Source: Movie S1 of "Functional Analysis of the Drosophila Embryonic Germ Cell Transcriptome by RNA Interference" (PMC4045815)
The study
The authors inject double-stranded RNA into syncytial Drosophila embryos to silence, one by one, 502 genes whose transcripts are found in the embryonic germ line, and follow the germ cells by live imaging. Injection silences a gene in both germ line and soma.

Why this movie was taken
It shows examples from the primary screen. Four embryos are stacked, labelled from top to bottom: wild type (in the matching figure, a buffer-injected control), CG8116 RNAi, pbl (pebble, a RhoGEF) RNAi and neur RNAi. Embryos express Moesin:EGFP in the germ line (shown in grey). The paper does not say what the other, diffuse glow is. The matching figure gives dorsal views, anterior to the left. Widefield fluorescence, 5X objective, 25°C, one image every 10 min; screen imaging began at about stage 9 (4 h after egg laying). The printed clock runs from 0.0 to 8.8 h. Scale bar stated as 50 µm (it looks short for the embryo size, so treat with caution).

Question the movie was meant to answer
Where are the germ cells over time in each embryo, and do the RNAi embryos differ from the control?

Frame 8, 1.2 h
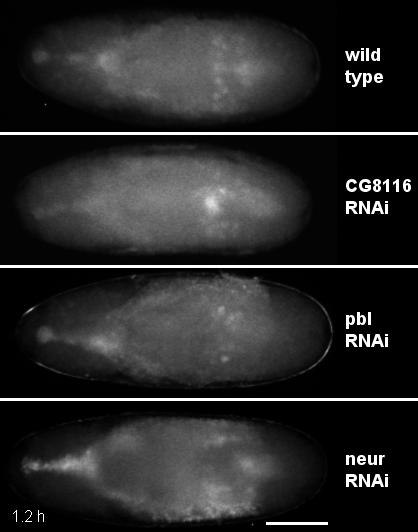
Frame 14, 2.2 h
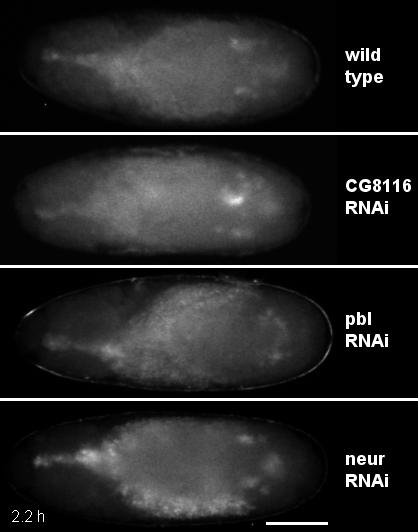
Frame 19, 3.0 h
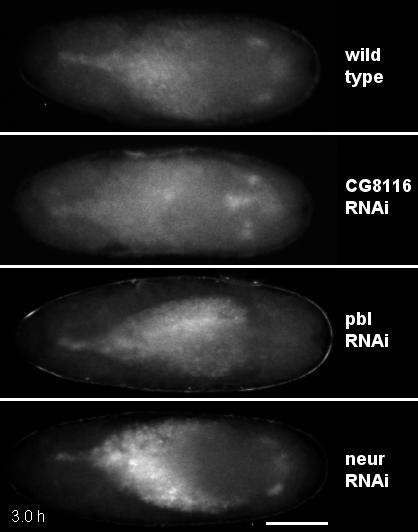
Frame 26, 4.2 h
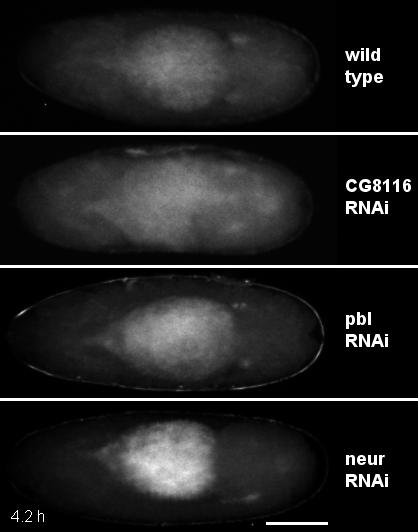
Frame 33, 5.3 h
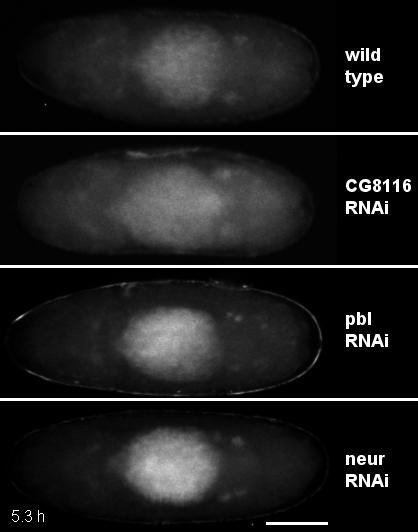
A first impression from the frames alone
Some CG8116 germ cells stay on the midline and seem to ride on the gut while the rest reach the gonad sites. Seen: from about 1.2 h a compact midline Moesin:EGFP mass outshines the lateral spots. Two lateral groups form, but the midline mass parts from them by 3.0 h and merges with the yolk's rear margin by 4.2 h. A midline group is visible there again from 6.0 h, and it ends clearly further posterior at 8.8 h. Its late backward shift, very roughly a tenth of embryo length, comes while the gut reshapes and the lateral clusters barely move. Known: germ cells must cross the midgut epithelium, and germ cells that fail to leave stay with the gut. Inference: the gene is needed for efficient exit or dispersal rather than for all later migration, and the late shift is passive gut transport. Continuity is uncertain while the yolk glow hides the group.

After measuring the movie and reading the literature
Some germ cells stay stuck in the gut
In the one fly embryo shown with CG8116 silenced, some germ cells stay in the middle of the body, according to the authors in the gut, while others gather at two gonad sites; the paper already marks these cells with arrows.

First what speaks against the reader: if the midline cells ride on the gut, the gut should go back with them. In this embryo the visible yolk glow does not. From frame 46 to 54 its half-height edge stays at 238-236 and its rear texture shifts 6 px, while the cells go 30 px. The method underestimated one control, and a yolk-poor gut segment would be invisible, so gut carriage remains possible, at about even odds.

In a normal fly embryo germ cells enter the midgut pocket, crawl through its wall, split left and right and gather in two gonads. The observation that some CG8116 cells do not is confirmed in 1 of 1 CG8116 embryo. The midline holds 0.92 of the germ-cell signal at frame 9, 0.64 at frame 17 and 0.34 at frame 54. In the 1 wild-type embryo it falls from 0.49 to 0 by frame 17, and in the 1 neur embryo to 0 by frame 19. The mass is bright from frame 1. It follows the yolk's rear edge and sinks into yolk texture at about frames 26-36, where continuity is not shown. From frame 38 it is distinct again, and shifts about 28 px after drift, near 10% of embryo length; the lateral clusters move only with drift. The late advance beats frame-order shuffles (p 0.002), though contrast is low at frame 50.

Seen: persistent midline cells, lateral clusters, a late shift. Untested: that they are inside the gut, why they remain, and what moves them. A 5x widefield view has no depth and no gut marker. That they are stuck in the midgut is very likely, mainly because the authors, with many embryos, say so. That the gene serves exit rather than later migration cannot be told from one embryo silenced in germ line and soma, and the paper scores CG8116 for misguided cells too.

The paper already reports the finding. Figure 1B has arrows on this mass and on the final posterior spot, captioned 'germ cells stuck in the midgut'. The text says such cells persist to the end of embryogenesis, and second dsRNAs were tested. Tre1 mutants are a known stronger failure. Only the late shift is undescribed, and I found no paper following it. It is one event with an untested cause. Real, but already explained by its authors, so scored low.

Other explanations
1. The final posterior spot is another group (misguided cells, or cells from the lower lateral cluster): 20%. For: no safe trace at f26-36, contrast low at f50, y changes 62 to 76, a small spot appears near the lower cluster at f53, and the spot leads the yolk glow. Against: steady advance beyond shuffle, lateral clusters only drift.
2. Active crawling, inside or outside the gut: 20% for the late shift. For: yolk glow did not go along. Against: one smooth direction, at the time the gut reshapes.
3. Focus or depth change, or tilt, giving apparent motion: 10%. For: the spot blurs at f48-51 and sharpens at f53-54. Against: gradual shift.
4. Yolk glow or display artefact for the midline mass: under 5%; wild type under the same filter reaches 0.
5. Slower or differently staged embryo rather than a gene effect: possible contributor, n = 1; its yolk stays broad longer. Against: cells still apart from both gonads at 8.8 h.

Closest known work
Nearest: PMC4045815 (source, opened): same embryo, same cells, same reading; left as new is only the measured late shift of about 10% of embryo length. PMC2911388 (opened, passages): tre1 scattershot, about 1 germ cell in gonads and 16 ectopic at stage 15-16; similar class but near-complete and in fixed embryos. PMC7479147 (opened, passages): live imaging, tre1 mutant cells move but fail to separate from the cluster inside the endoderm; early stages, no late gut transport. PMC13273321 (opened, passages): E-cadherin level tunes midgut exit; different gene. PMC1885258 (opened, passages): Six4 mutant germ cells cross the gut normally and fail later; a contrast. PMC300690 and PMC2557050 (Tre1 originals) could not be opened.

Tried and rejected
Went against the reading or failed: gut co-movement test, yolk edge and texture did not follow the spot; the edge measure in a check likewise gives 244-248 to 239 at the 40% level from f42-48 to f51, and f54 there is contaminated by the spot. Texture tracking underestimated one control. Hidden interval f26-36 is barely above yolk texture. Free tracking lost the spot after f49; late positions use a guided search. The ridge in the other embryos found yolk or weak lines. First phase-correlation script crashed, replaced in a check. Searches for late transport of trapped germ cells gave nothing. Not possible here: gut marker, photoconversion, tissue-specific knockdown, more embryos.

